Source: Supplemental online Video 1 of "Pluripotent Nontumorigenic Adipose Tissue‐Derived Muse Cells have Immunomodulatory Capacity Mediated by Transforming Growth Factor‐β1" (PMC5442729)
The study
The authors isolate multilineage-differentiating stress-enduring cells from human abdominal lipoaspirates (Muse-AT cells) using collagenase, then overnight cold and hypoxia without nutrients, with no cell sorting or genetic manipulation. They then examine the cells' stem cell features and their effects on immune cells.

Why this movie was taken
It is part of the basic description of the cells in culture after isolation. According to the methods, cells are seeded in nonadherent plastic dishes in DMEM with 20% FBS. Single greyscale panel that looks like transmitted light; no fluorescent marker is seen or stated. The black side bars are not data. A yellow day/month/year clock at top left runs from 06/06/2015, about 15:15, to 10/06/2015, about 18:11 (small digits, hour hard to read), roughly 99 h. Frame interval and scale are not given; many frames are duplicates.

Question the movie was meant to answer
How do the number, distribution, shape and arrangement of the cells change, if at all, over several days in this culture?

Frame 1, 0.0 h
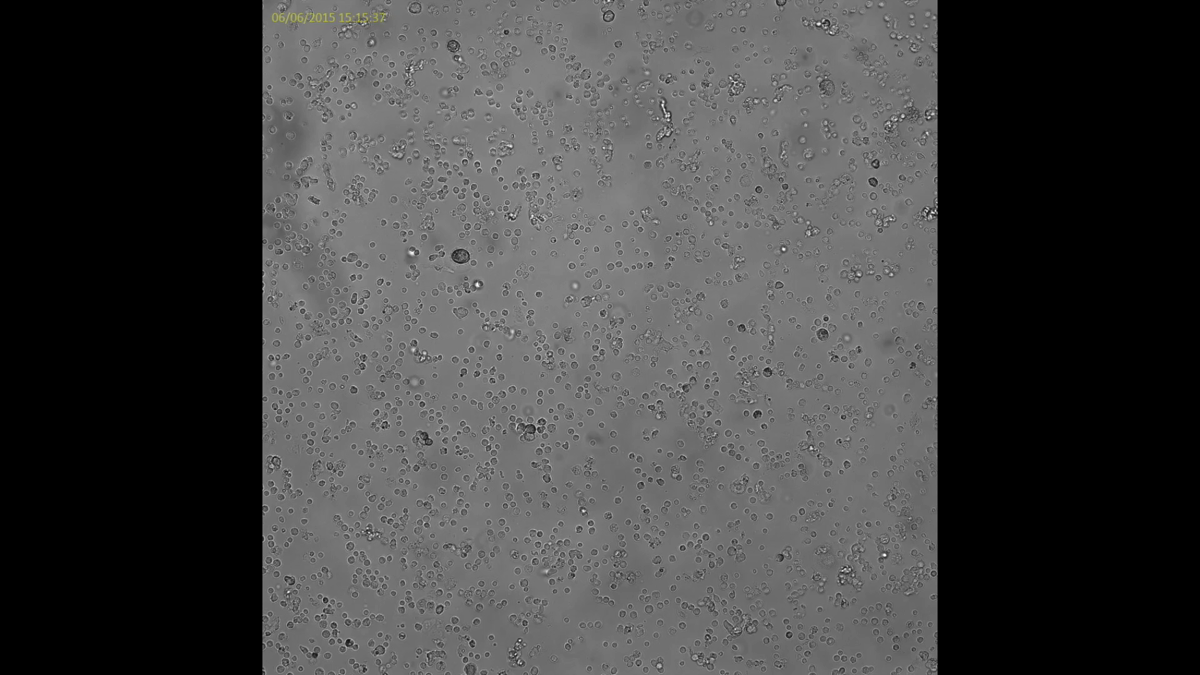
These are human fat-derived cells that have survived, or are still dying from, a harsh selection. Collagenase freed them from lipoaspirate, where adipocytes share the tissue with stromal, vascular and blood cells. A night of cold, hypoxia and starvation was then meant to kill most of them and leave the stress-tolerant Muse-AT cells. The cells are now back in serum-rich medium on plastic that denies them integrin-based anchorage. In other work, Muse cells in suspension survive, divide and build spheroid clusters, while ordinary stromal cells without a foothold tend to die by anoikis. The coming four days test whether these cells persist, multiply, move together or begin to spread.

At the start, the population is dispersed and unattached in form: hundreds of small, round cells have settled as singles, pairs and short chains, and I see no clearly spread, fibroblast-like cell. A few much larger, darker round cells stand out, so the population is mixed. The ragged, granular clumps between them are probably dead cells and matrix fragments left by digestion, rather than organised clusters. Without a marker, shape alone cannot tell Muse-AT cells from residual blood cells or dying stromal cells.

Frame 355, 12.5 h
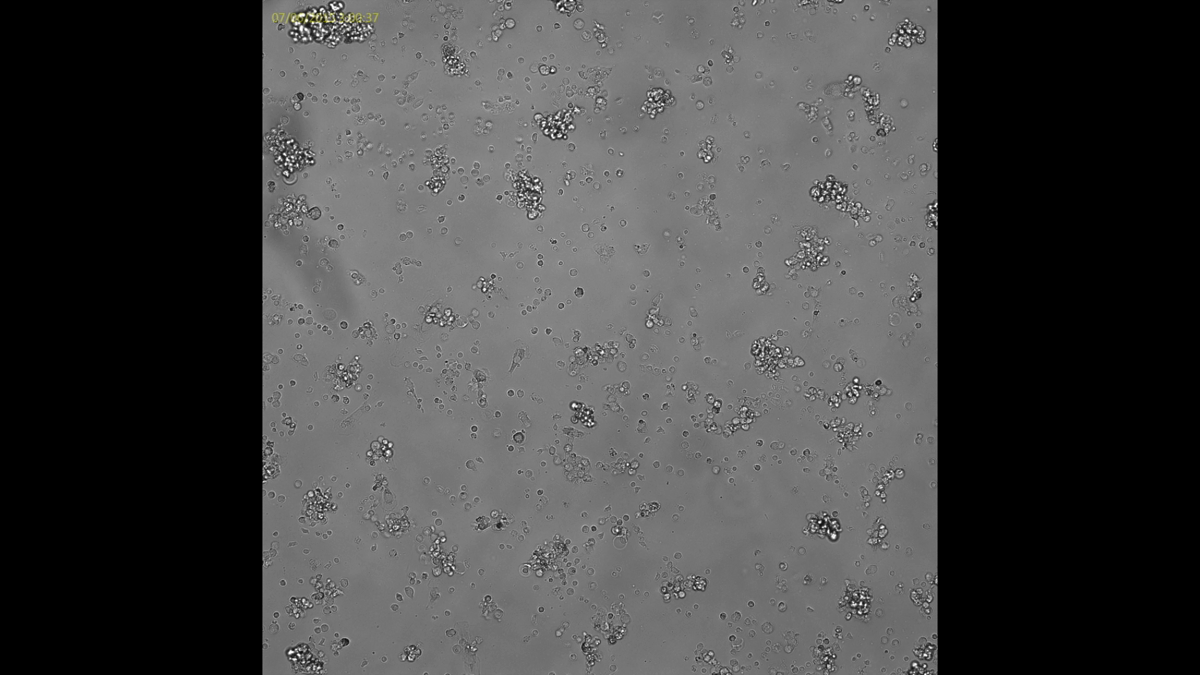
The cells are gathering into clusters, and much too fast for division to be the main cause. Small groups appear within about 2-4 h on the clock. By 7.5-11 h, loose grape-like aggregates have taken in many of the singles and left cleared ground between them. Clusters also shift position and appear to join, so aggregates as well as single cells are collected. Individual cells stay distinct, so the clusters have not compacted into smooth spheroids.

Some cells are active: one large, dark round cell elongates by about 3.8 h, is spindle-shaped by 5.5 h with small cells beside it by 7.5 h, then can no longer be told apart from a small clump. Other cells now show thin tapering processes, suggesting some grip on this "nonadherent" plastic. Motile cells of this kind probably sweep up and pull in neighbours, with cadherins or other surface adhesion holding them. Drift and sticky DNA from dead cells could contribute, so clustering alone does not identify Muse-AT cells. Some early clumps I called debris may have seeded clusters.

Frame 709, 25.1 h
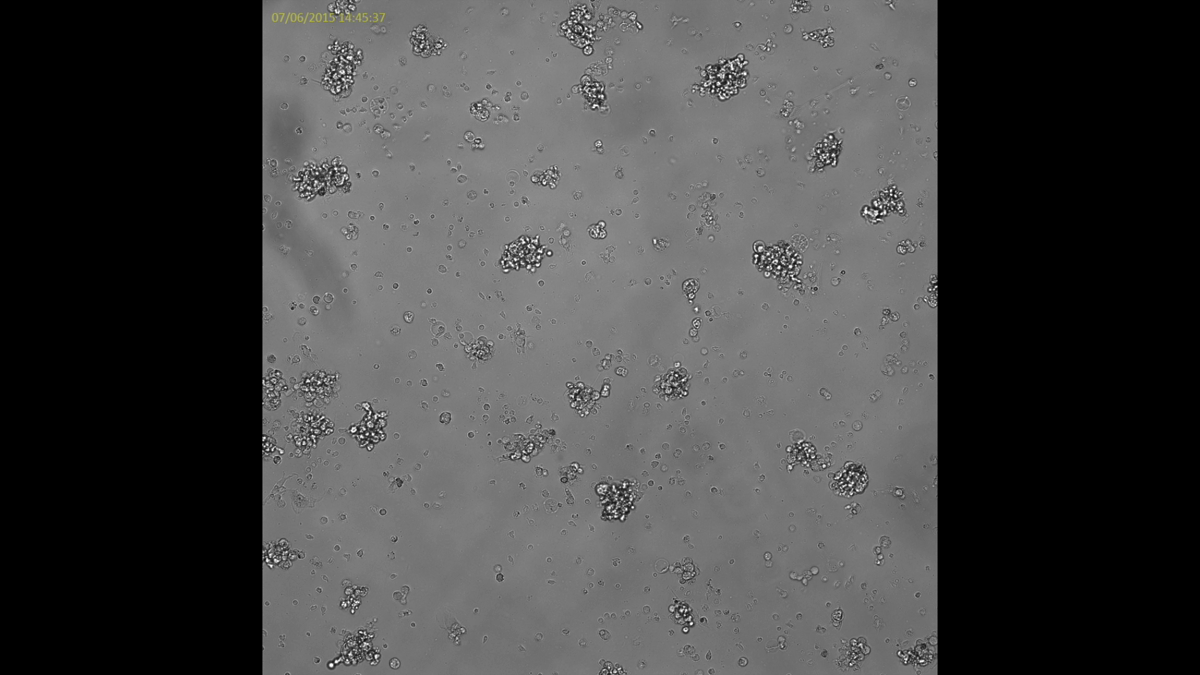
The cells are now building their aggregates mainly by fusing existing clusters, so there are fewer but larger and denser clumps with cleared ground between them. Two neighbouring clusters close on each other from 13.8 h on the clock, touch by about 15.7 h and are one elongated mass by 17.5 h; elsewhere a two-part, elongated aggregate pulls into a compact one by about 19.8 h. That rounding implies cell-cell adhesion with some contractile pull, though individual cells still bulge at the surface and no smooth spheroid has formed.

Clusters travel about a quarter of their own width per hour, but share no heading: those I can follow move in many directions, with no net inward drift from the field edges. That makes a strong common flow or a sloped dish an unlikely cause. Traction by motile cells within or under each cluster fits better, with adhesion keeping what they bring together; small local currents remain possible. A few spindle cells persist, so some grip the plastic. Many small, pale singles stay outside the clusters, probably dying or less adhesive cells. Cluster growth here is not evidence of proliferation.

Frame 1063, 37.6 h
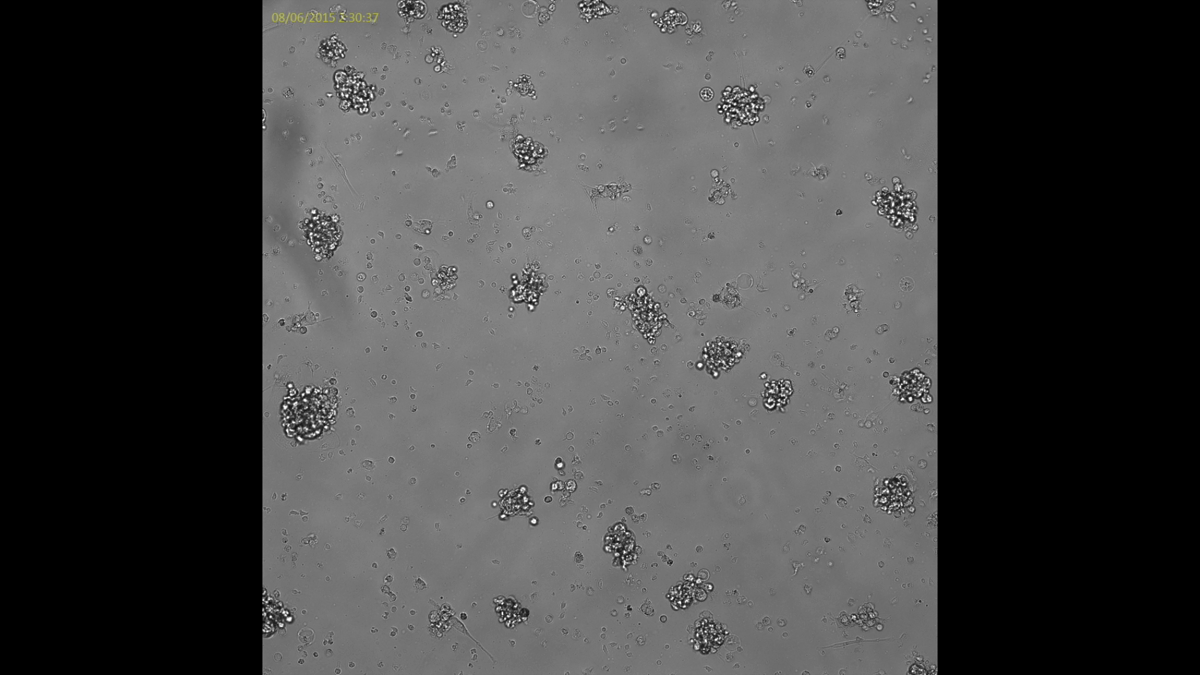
The cells keep fusing their clusters and rounding up the result, so adhesion and contraction remain the main processes. Near one edge, several groups join into an elongated mass by 27.5 h on the clock and take in another cluster by 31.5 h. The mass then pulls from a ragged shape into a dense, nearly round aggregate by 35.2 h. A central pair touches, merges around 31.5 h and is still elongated. Surface cells remain distinct, so compaction is incomplete.

More cells are now gripping the dish. From about 29-31 h, thin straight processes project from some clusters, and by 35.2 h several long spindle cells lie on the surface, probably fibroblast-like stromal cells. Neighbouring clusters still move in different directions, and some appear to reverse, which fits pulling by attached cells better than shared flow, though local currents could contribute. Many pale singles still stay outside, and I see no clear division: fusion alone can explain the larger clusters.

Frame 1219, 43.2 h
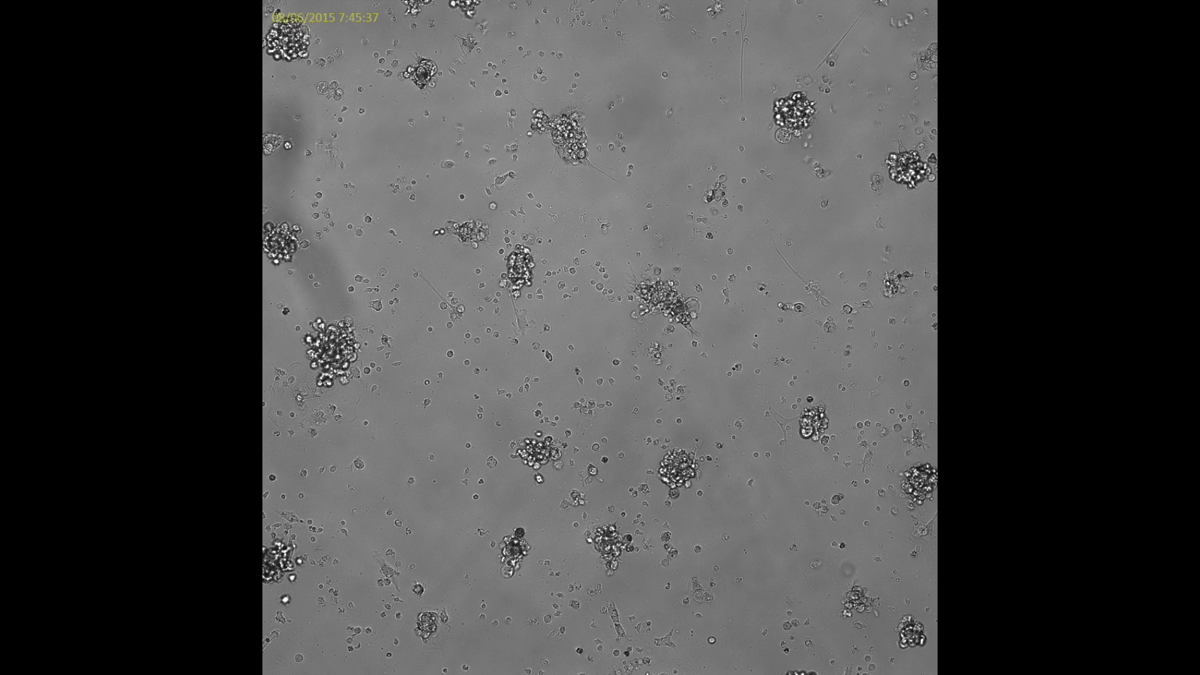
The cells are still enlarging their aggregates by fusion, but they also keep rearranging them, so rounding is not yet permanent. Two neighbouring clusters touch at 36.2 h on the clock, form one elongated mass by 37 h, then move largely out of view. The large aggregate that pulled into a dense, near-round mass stays compact only until about 37 h. It then bulges into lobes and is looser and elongated by 40.5 h. Its cells probably bind weakly enough to slide past one another.

Attached spindle cells now look more closely involved. Two groups that join neighbouring clumps become pale, spread masses with thin processes reaching onto the dish. Anchored stromal cells probably pull on these clusters, although some may merely be carried along. Other nearby clusters move apart, so proximity does not guarantee fusion. Many small singles remain outside, some sharper now probably through focus, and I cannot identify division.

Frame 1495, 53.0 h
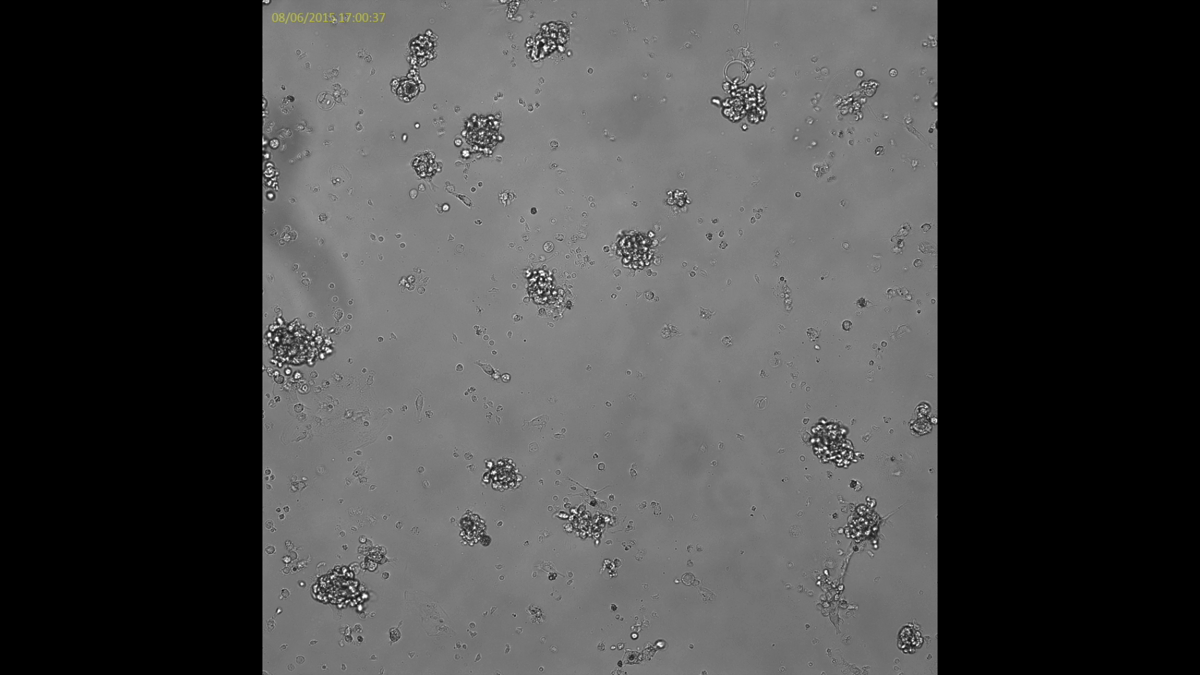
The cells are cycling between gripping the dish and rounding back up, while their clusters continue to fuse. The pale, spread central mass gathers into a dense aggregate by 42 h on the clock, so the spreading in my last note was temporary. A smaller neighbouring cluster extends processes at 42 h, rounds at 43.5 h, sits with a broad, flattened spindle cell at 45.2 h, then rounds again and moves toward a larger aggregate, with a spindle cell remaining nearby at 49.8 h. Stromal cells within or beneath the clusters probably crawl, pull and release, which could explain movement in different directions, including reversals.

Two clusters near one side close in from 40.5 h, touch between about 45 and 46.5 h, and form one compact, irregular mass by 49.8 h. Nearby, a strand of stretched cells links another aggregate to a spread group, probably under tension. Loose singles look sparser, through capture, death or focus. I cannot identify division.

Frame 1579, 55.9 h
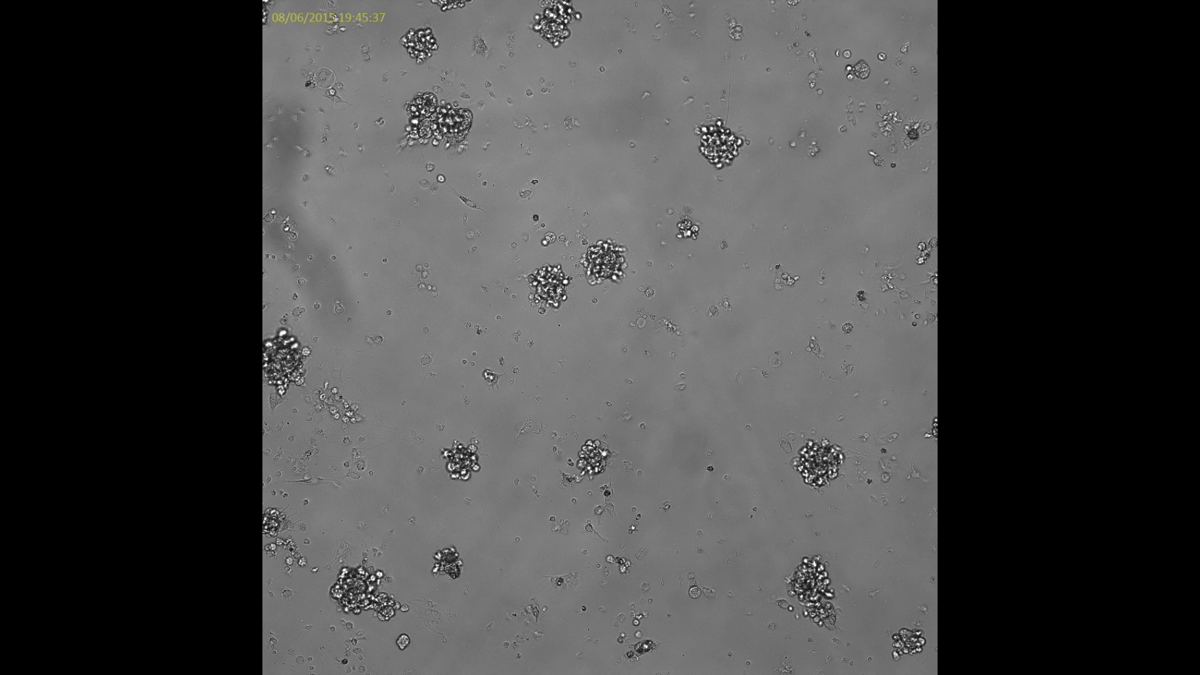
The cells are still joining clusters, but contact is now clearly reversible. A linked pair separates by 50.8 h on the clock; one member then meets a large aggregate and a smaller cluster, and all three form a lobed mass by 52.5 h. Elsewhere, a small pale cluster meets a large aggregate at 50.2 h, is nearly free at 50.8 h, joins again at 51 h, separates at 51.5 h and is back in contact by 52 h. Early adhesions are probably too weak to resist opposing pulls until more cells engage.

The aggregate I thought was under tension supports that reading: its strand is no longer obvious by 50.2 h, and it closes on the spread group until the two join by 52.5 h. Retraction of stretched stromal cells is a likely cause. A nearby loose, spread mass also rounds up, leaving spindle cells beside it. Another spindle cell keeps round cells attached as it changes orientation, then looks rounder at 52.5 h. Division remains unidentifiable.

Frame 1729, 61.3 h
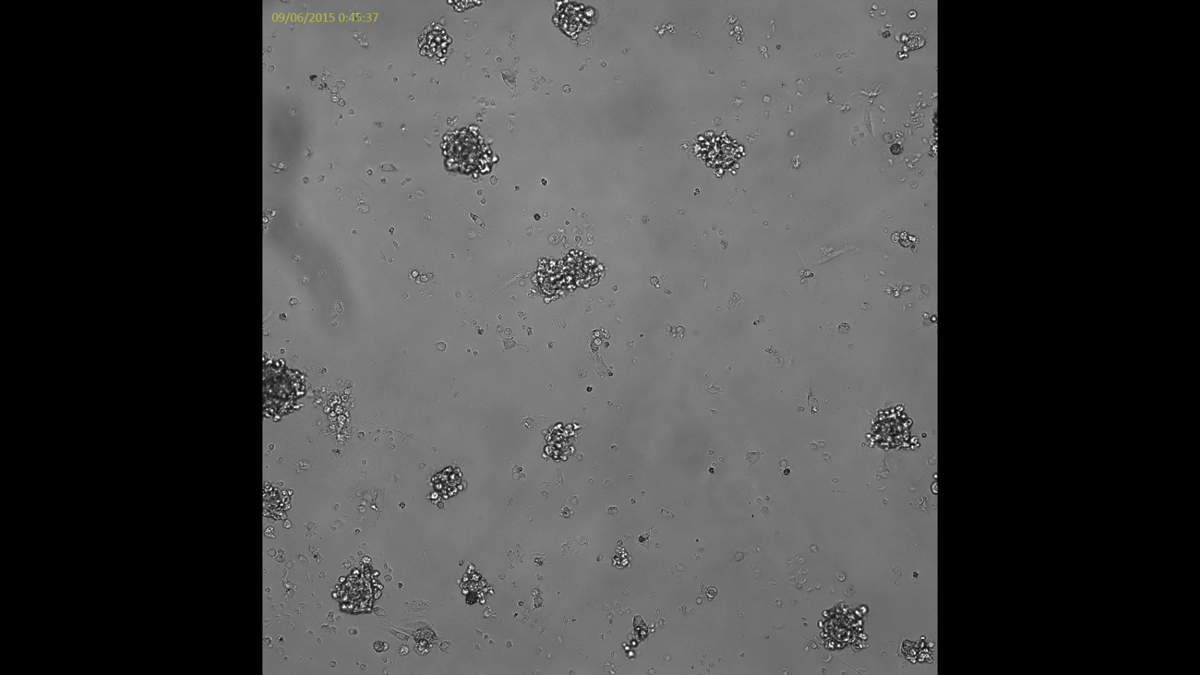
The cells now complete a fusion quickly: the three-part lobed mass is still two-lobed at 53.2 h on the clock but has pulled into one nearly round aggregate by 54.2 h, and it stays compact to 57.5 h. Cell-cell adhesion and cortical contraction probably drive this rounding, though surface cells still bulge. A tapered aggregate elsewhere also loses its tail and rounds up. The central pair joins more slowly, remaining apart through 55 h, touching by about 56.8 h and forming one elongated mass by 57.5 h. A long, stretched cell beside it may be pulling, but I cannot show that.

Contact remains reversible. A small group leaves a large aggregate by 54.2 h, then spreads beside spindle cells by 57.5 h. Another spindle cell holds nearly the same place while the rounded aggregate passes close by without capturing it, so some cells are firmly anchored. More spread cells are visible between clusters, suggesting growing attachment, although focus could contribute. Division remains unidentifiable.

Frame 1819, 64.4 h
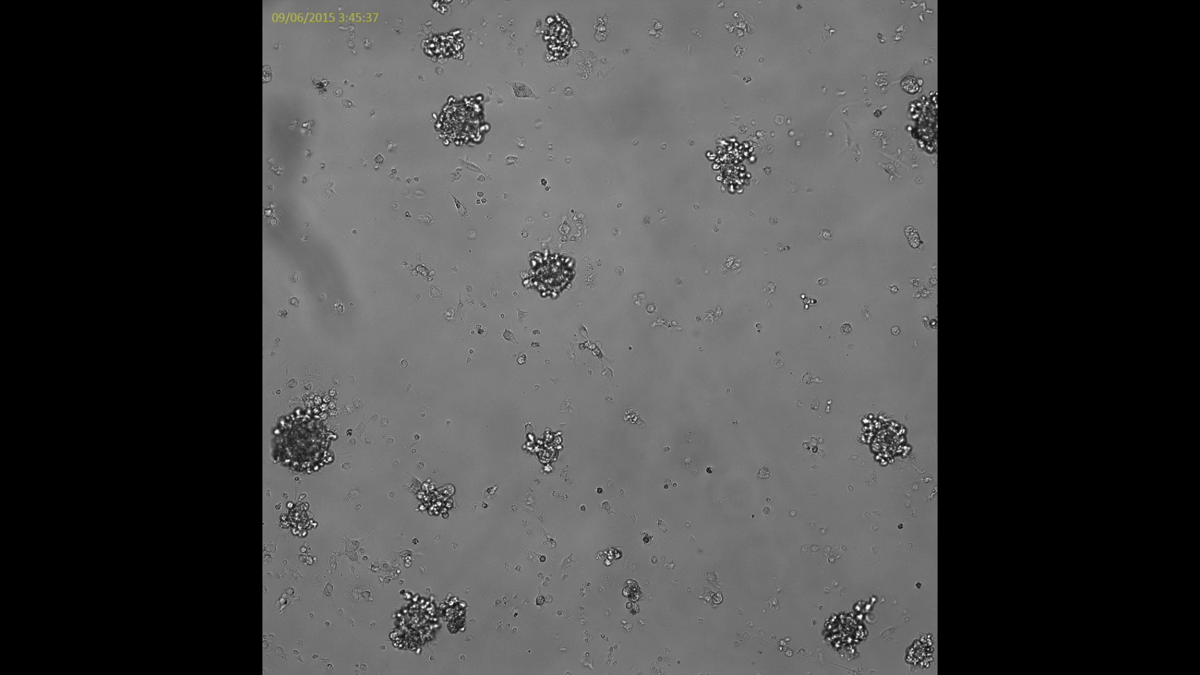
The cells are again turning contact into compaction. The central pair, still two-lobed at 58 h on the clock, shortens from about 59.5 h and is a nearly round aggregate by 60.5 h, roughly four hours after first touching. That is slower than the earlier three-part mass, so rounding speed varies between clusters.

The best evidence yet for pulling comes from two clusters near one corner. A long, straight process reaches from the smaller toward the larger from 58 to 59.5 h while the gap narrows; it is gone by 60 h and the clusters touch by 60.5 h. A stretched stromal cell probably shortened and drew them together, although its far attachment is unclear. The larger cluster also absorbs a nearby clump by 60 h.

Adhesion remains reversible: the largest, densest aggregate touches a pale, loose group at 58 h, leaves it by 58.5 h and rejoins it by 60.5 h. Other clusters loosen into lobes or a protruding chain. Division remains unidentifiable.

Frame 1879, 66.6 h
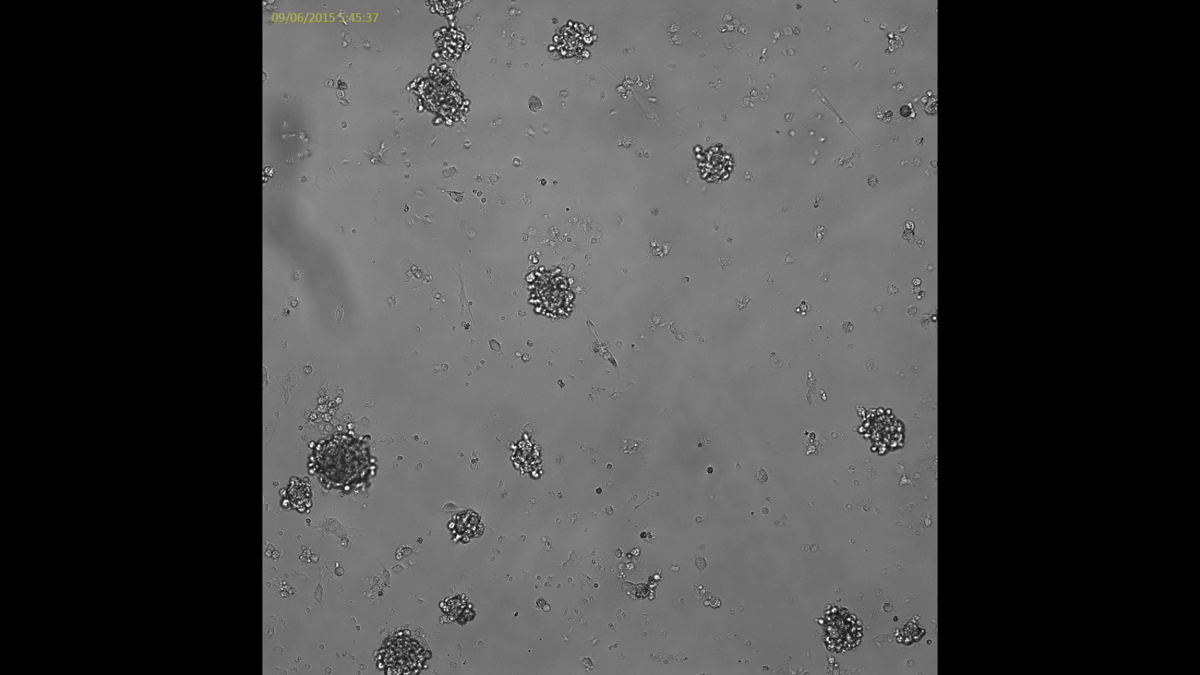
The cells compact several loose clusters while others fail to hold contact. The aggregate with the protruding chain draws it in and is nearly round by about 61.5 h on the clock, and a lobed cluster farther up the same side also tightens by 62.5 h, probably through adhesion and cortical contraction.

The pair I gave as the best evidence for pulling separates by 60.8 h and stays apart, so whatever drew them together did not secure fusion. Meanwhile two clusters at the opposite end of the field touch by 62 h, forming a chain with a third.

The pale, loose group barely moves while the largest aggregate shifts beside it, meeting it and parting again, so this group is probably anchored by attached stromal cells. Another cluster rounds up as a flattened cell emerges from beneath or beside it, and is almost separate by 62.5 h. Single stromal cells remain dynamic: one stretches into a long spindle from about 62 h while its neighbour retracts its processes to an oval. I still cannot identify division.

